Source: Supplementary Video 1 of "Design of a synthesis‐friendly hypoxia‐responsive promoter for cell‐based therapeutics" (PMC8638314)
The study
The authors design a synthetic hypoxia-responsive promoter, SFHp, without long sequence repeats, integrate genes under its control into HEK293 cells by lentivirus, and use the chemical DMOG to activate the hypoxia (HIF) pathway in culture. They test reporters, an engineered RhoA and a secreted cytokine.

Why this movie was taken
It tests the engineered RhoA. The stable HEK293 cells carry SFHp-driven CaRQ, a chimeric RhoA built to need calcium for activity, with a Lyn tag meant to direct it to the plasma membrane and fused to the yellow fluorescent protein Venus. The grey signal is Venus, so it shows where the CaRQ fusion is. Matching still images are from cells pre-treated with DMOG (1 mM, 24 h in the paper) and taken at 40×; the video legend does not repeat this. Single panel, widefield fluorescence, one frame every 10 s; printed clock 00:00 to 10:40 (min:s). After a baseline period, 10 µM ATP, used to raise cytosolic calcium, is added at 3 min 10 s. No scale bar.

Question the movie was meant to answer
Does the shape or behaviour of cells expressing CaRQ change after ATP is added, and if so how, when and where?

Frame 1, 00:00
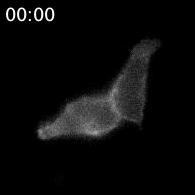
Two neighbouring HEK293 cells are spread and joined at a contact, and both already carry CaRQ before any calcium stimulus. Their Venus signal means SFHp has been driving the transgene; if they were DMOG-treated like the matching stills, DMOG blocked the prolyl hydroxylases that mark HIF-α for destruction, letting HIF switch on the promoter. The Lyn tag should anchor CaRQ by lipids to the inner plasma membrane. Venus fits this, tracing parts of the cell edges and showing strongly along much of the contact, where two membranes probably add up. The haze inside is harder to place, because widefield collects membrane above and below along with any internal pool. The brightest patch, at the broader cell's free margin, could be folded membrane, a thicker region or internal CaRQ.

ATP is expected to act on P2Y receptors, releasing calcium from the ER through IP3. Calcium should then permit CaRQ to signal as RhoA, which through ROCK activates myosin II and tightens the actin cortex, so blebbing or retraction could follow. Venus reports where CaRQ is, not its activity or calcium.

For now both cells are elongated, with extended ends and no obvious blebs, which suggests adhesion is holding against resting cortical tension. One frame cannot show whether they are stable.

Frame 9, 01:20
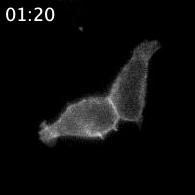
Before any ATP, the broader cell is already remodelling its free end while both cell bodies hold their shape and stay joined. Small projections become clear on that end at 00:10, partly because focus sharpens then; it widens by about 01:10, and by 01:20 a rounded lobe extends from its side. This is probably a ruffling lamellipodium, in which Rac and Arp2/3 drive actin growth against the membrane; a small bleb is possible for the lobe, but the shape alone cannot decide. The end does not pull back, so there is no sign of whole-cell contraction, and this local activity is the baseline against which any ATP response must be judged.

CaRQ now traces thin lines around both cells and along their contact, which strengthens the case for membrane targeting, though the crisper outline is mostly better focus rather than recruitment. The bright patch on the broader cell's free margin resolves into an edge with a short spike, favouring folded or ruffled membrane, although an internal pool remains possible.

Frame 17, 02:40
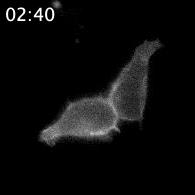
Still before ATP, the broader cell shifts its protrusive activity from its free end to its free margin. The small projections at the end are mostly gone by 01:50 and the rounded side lobe shrinks to a short point by 02:40, while the neck behind fills out. Meanwhile a dim fringe appears beside the bright edge by about 01:50 and runs along much of that margin by 02:40. This is probably a thin lamellipodium, built by Rac-driven branched actin. It looks faint because little membrane is stacked there, whereas the bright CaRQ band now lying behind it fits folded membrane or the thicker cell edge. Slightly softer focus could exaggerate the fringe, but its local, gradual growth favours real spreading.

The lobe's withdrawal within about a minute fits either a ruffle or a bleb, so that question stays open. Both cell bodies and their contact hold, and the narrower cell barely changes: resting CaRQ is not causing visible whole-cell contraction.

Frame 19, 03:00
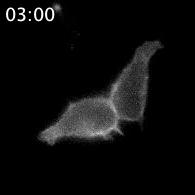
The broader cell keeps trading one kind of protrusion for another, ten seconds before ATP. At its corner near the contact, the short hooked spike straightens by 02:50 and its tip reaches farther out by 03:00. An advancing tip favours a filopodium, pushed out by a bundle of actin filaments, over a retraction fibre, whose tip would stay anchored while the cell withdrew; an existing spike swinging into focus could add to the apparent growth.

Meanwhile the dim fringe along the free margin thins and breaks up, leaving mainly a small tuft near the spike. If it was a lamellipodium, its actin is probably disassembling faster than it is being rebuilt, as happens in normal protrusion cycles.

The narrower cell keeps its outline, with a faint thin process at its lower corner, and the contact holds. The baseline is therefore restless at the edges but stable in the cell bodies, so an ATP response would have to exceed this local turnover.

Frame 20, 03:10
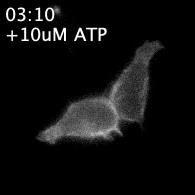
ATP arrives in this frame, and neither cell shows a clear contractile response yet. The broader cell's free end still reaches out, if anything slightly farther, with faint streaks that could be membrane folds. The narrower cell keeps its elongated shape, and the bright CaRQ line along the contact is unbroken. This is not evidence against the pathway: ATP must first mix into the medium, and although receptor-driven calcium release can take only seconds, ROCK and myosin II usually need longer to build visible tension.

The spike near the contact looks slightly curved beside a more distinct tuft, but its tip holds the reach it had gained before ATP. That is compatible with a filopodium that has stopped growing for the moment and bent a little, so its actin core has probably not begun to withdraw. The broader cell's upper shoulder looks a little smoother, possibly from early cortical tension, but liquid addition or a slight focus shift could do the same. It would need to progress in later frames to count as a response.

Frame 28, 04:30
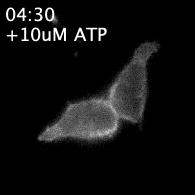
The cells' small protrusions are smoothing away in the first 80 s after ATP, but the broader cell does not yet contract as a whole. Its spike and tuft near the contact merge by about 03:50, as the margin fills in between them while the spike tip shortens, and leave a rounded corner by 04:20. Its free end loses its ragged side projection and narrows to a point, yet keeps its full reach, and the cell covers about the same area as before ATP. The narrower cell's hooked tip does retreat slightly and is blunter by 04:30, while the thin process at its lower corner remains.

Calcium-enabled CaRQ could be shifting the balance from Rac-driven protrusion towards ROCK–myosin II tension, but margin spreading and the ordinary turnover seen before ATP explain much of this too. The hint of a response lies in several sites on both cells smoothing together. ATP receptors acting through endogenous RhoA could do the same, and Venus cannot separate these.

The cell bodies stay spread, their contact holds and no clear blebs form, so adhesion still resists any added tension. The broader cell's upper shoulder has become angular, perhaps pulled against an adhesion, so my earlier smoothing did not progress.

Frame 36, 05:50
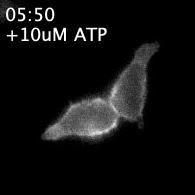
The contractile response now reaches the cell margins, and the narrower cell forms what is probably its first bleb. Its lower corner begins to round by 05:40, and by 05:50 a small hollow ring sits just outside it, where the thin process was. CaRQ outlining a dim interior suggests a membrane bubble. Myosin II tension probably raised internal pressure and pushed membrane off the actin cortex there; a swollen retraction fibre or a shed vesicle remains possible.

The broader cell's free end, which had held its reach, now draws back from about 04:50 and blunts: its distance from the contact falls by about 5%. Protrusion is not fully shut off, since tiny spikes appear at its upper shoulder and free margin around 04:40–04:50, but by 05:40 the free margin is a smooth arc. CaRQ brightens there mainly at 05:30, when edges sharpen all over both cells, so focus explains much of it; a steeper edge may add to it, and recruitment is not shown. A slight bulge on the upper edge near the contact could be an early bleb.

The contact holds, bowing towards the broader cell around 05:30–05:40 and then straightening, which tilt or focus could produce. The narrower cell's far tip barely moves, so contraction is uneven and adhesion still prevents full rounding.

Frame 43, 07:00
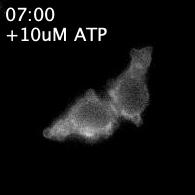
Both cells now go from drawing in their edges to blebbing at many sites and contracting their bodies, about three minutes after ATP. The slight bulge on the broader cell's upper edge swells into a lobe by 06:10 and persists as a blunt cone. Lobes also appear on the narrower cell beside the contact and along the broader cell's free margin by 06:20, and a CaRQ-lined ring caps the broader cell's free end by 06:30. The narrower cell's far tip blebs as well: a hollow, CaRQ-rimmed lobe swells at its inner corner by 06:20. Myosin II pressure probably detaches membrane from weak spots in the cortex; the cone's persistence also allows a ruffle or slow cortical repair.

The narrower cell's body shortens and rounds below a neck, while its tip, which had moved little in the previous interval, draws back and flares around the new lobe, probably still partly anchored. The distance from contact to tip falls by about 8% between 05:50 and 07:00. Its corner ring stays attached and becomes a stubby projection, arguing against a shed vesicle.

The cells stay joined, but the CaRQ line at their contact blurs as edges soften everywhere from about 06:00, probably because the rounding cells tilt or leave focus. That blurring does not show CaRQ leaving the membrane.

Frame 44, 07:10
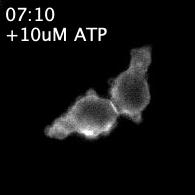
Both contracting cells now prove to have rounded bodies, each with a narrower, still-extended end. Much of this probably developed over the preceding minutes: edges sharpen everywhere within 10 s, so refocusing, perhaps to a higher plane through the now taller cells, explains most of the apparent jump. Myosin II tension in the cortex would pull the bodies towards spheres, while remaining adhesions probably hold the ends out.

CaRQ again forms a crisp, straight line at the contact, supporting my reading that its blurring was optical and showing that the junction withstands the contraction. CaRQ rims around dimmer interiors also strengthen the case for membrane targeting.

The narrower cell's lobe beside the contact resolves into a small hollow ring, favouring a bleb. The broader cell's cone sits outside a continuous CaRQ rim; a simple bleb would open into the cell, so the cone may lie at another height or be folded membrane. The intensely bright free margin probably stacks membrane, and its gain in brightness need not mean recruitment.

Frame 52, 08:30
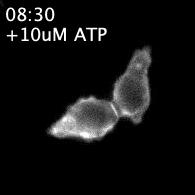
Both cells are resorbing blebs, but only the narrower one shows signs of relaxing about four to five minutes after ATP; the broader one is still shortening. The narrower cell's ring beside the contact shrinks and is gone by 08:20, while the broader cell's cone sinks to a low bump, about two minutes after it formed. In other blebbing cells the rebuilt cortex takes 1–2 min to pull a bleb back in (PMC4632591), so the pace is ordinary and does not prove that tension has fallen. Low new bumps still rise at the narrower cell's outer flank by 07:20 and beside the broader cell's cone by 07:40, then flatten.

The narrower cell stops shortening, its neck fills in and its body becomes a teardrop. Calcium may be falling as it is pumped back and P2Y receptors desensitise, leaving CaRQ less active. The broader cell instead loses about another 4% of its length; its neck notch smooths by 08:20 as the free end is drawn in to a taper, which continued myosin II tension would explain.

The narrower cell's corner projection persists. CaRQ brightens in the broader cell's end, mostly from 07:50, probably because withdrawn membrane folds there and focus improves a little; recruitment is not shown. The contact stays intact and straight.

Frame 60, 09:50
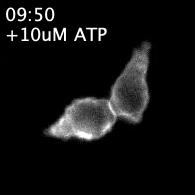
Both cells now re-extend, which is the first sign that the broader one is relaxing too. Between 08:30 and 09:50 each lengthens by about 4–5%. The narrower cell's body settles into a smooth taper and its far tip creeps outward as a dim extension by about 09:20, probably actin-driven protrusion resuming as tension falls. Its corner projection merges into a broader base, as if the cell is re-spreading there.

The broader cell's free end creeps outward over the same minute, also as a dim tip. Notches return between its body and that end from about 09:10 and are clear by 09:40, but its overall length and area grow, so this is probably a narrow end advancing from a still-rounded body rather than a second contraction. Residual cortical tension could keep the body round; calcium is not measured. The last bump flattens, and the end dims slightly as it spreads, probably because its folded membrane opens out.

The contact holds but bows into the broader cell by 09:50, suggesting an altered force balance across it. No new blebs are clear.

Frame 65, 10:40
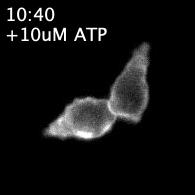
Both cells settle into a partly recovered state rather than contracting further. The broader cell's notches soften slightly and it lengthens a little more, so its recovery is still under way. The narrower cell keeps its taper and corner projection, while its tip fills out a little without clearly advancing. Small bumps roughen the broader cell's upper edge, but none grows into a clear bleb.

The contact stays intact and curves steadily further into the broader cell, without any jump in focus. In two-cell worm embryos, such an interface bulges toward the cell with lower pressure, set by unequal actomyosin tension (PMC3254656), so the narrower cell may carry more tension despite its elongated shape. Re-spreading of its base against the neighbour, or tilt, could also bend the contact.

Across the movie, smoothing of small protrusions, then shortening, blebbing and body contraction, followed ATP within minutes and partly reversed: each cell has regained roughly 40% of the length it lost. This fits transient CaRQ–ROCK–myosin II activity, but without calcium readings or cells lacking CaRQ, endogenous ATP signalling remains possible. CaRQ stays at the edges and contact, with no demonstrated recruitment.

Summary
HIF activity drives SFHp, so these HEK293 cells make CaRQ, and its Lyn tag probably holds it at the plasma membrane: Venus traces cell edges and contact. HEK293 cells have native purinergic receptors through which ATP raises calcium (PMC3443220), which should let CaRQ act as RhoA and tighten the actin cortex through ROCK and myosin II. Neither calcium nor RhoA activity is measured.

Before ATP (00:00–03:00), both cells stayed spread while the broader cell cycled small protrusions. After ATP at 03:10, small protrusions smoothed away by 04:30 while the broader cell kept its reach and area; its free end drew back from about 04:50. The narrower cell formed a probable first bleb at 05:50; lobes and rings followed at several sites, including both far ends, from 06:10 to 06:40, and both bodies were rounded by 07:10. By 08:30 several blebs had shrunk, but the broader cell was still shortening. Both cells then re-extended, partly recovering by 10:40. The contact held throughout.

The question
Yes, both cells change after ATP: clear shortening of the broader cell starts at about 1.5–2 min, probable blebs appear from about 2 min 40 s, and bodies are clearly rounded by about 4 min. The broader cell loses about 14% of its length and the narrower about 11%; each regains roughly 40% of the loss. Comparing 03:00 with 05:50, 07:10, 08:30 and 10:40 shows this; refocusing exaggerates the sharp look of 07:10. Blebs arise at free ends, margins and beside the contact.

The movie clearly answers whether, when and where shape changes, but only partly links it to CaRQ. Two cells, no calcium readout and no CaRQ-free or vehicle control leave other causes open. Calcium alone can activate native RhoA, peaking at about 4 min in fibroblasts given ionomycin (PMC11548655). Disturbance from adding liquid is also possible.

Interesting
The contact, nearly straight through the baseline and at 07:10, bows strongly into the broader cell from 09:50 to 10:40. The narrower cell may have gained relative pressure. I am confident of the bow, unsure of the cause: a brief similar bow at 05:30–05:40 came with a focus change, so tilt could contribute. Confocal stacks with laser ablation of each cortex would test it.

CaRQ signal intensifies along the broader cell's free margin, but it jumps with refocusing at 07:10 and then reaches the display ceiling, so its later level cannot be compared. Membrane folding is likelier than recruitment, with low confidence. A second membrane marker, imaged unsaturated as a ratio with Venus, would separate them.

The cells differ in timing: the narrower one stops shortening by about 07:50, the broader one near 08:30, and the broader one is still lengthening at 10:40. CaRQ level, calcium duration or adhesion may differ, but this is one pair. Imaging calcium, a RhoA–GTP sensor and Venus level across many cells, with a ROCK inhibitor, would show which predicts recovery.

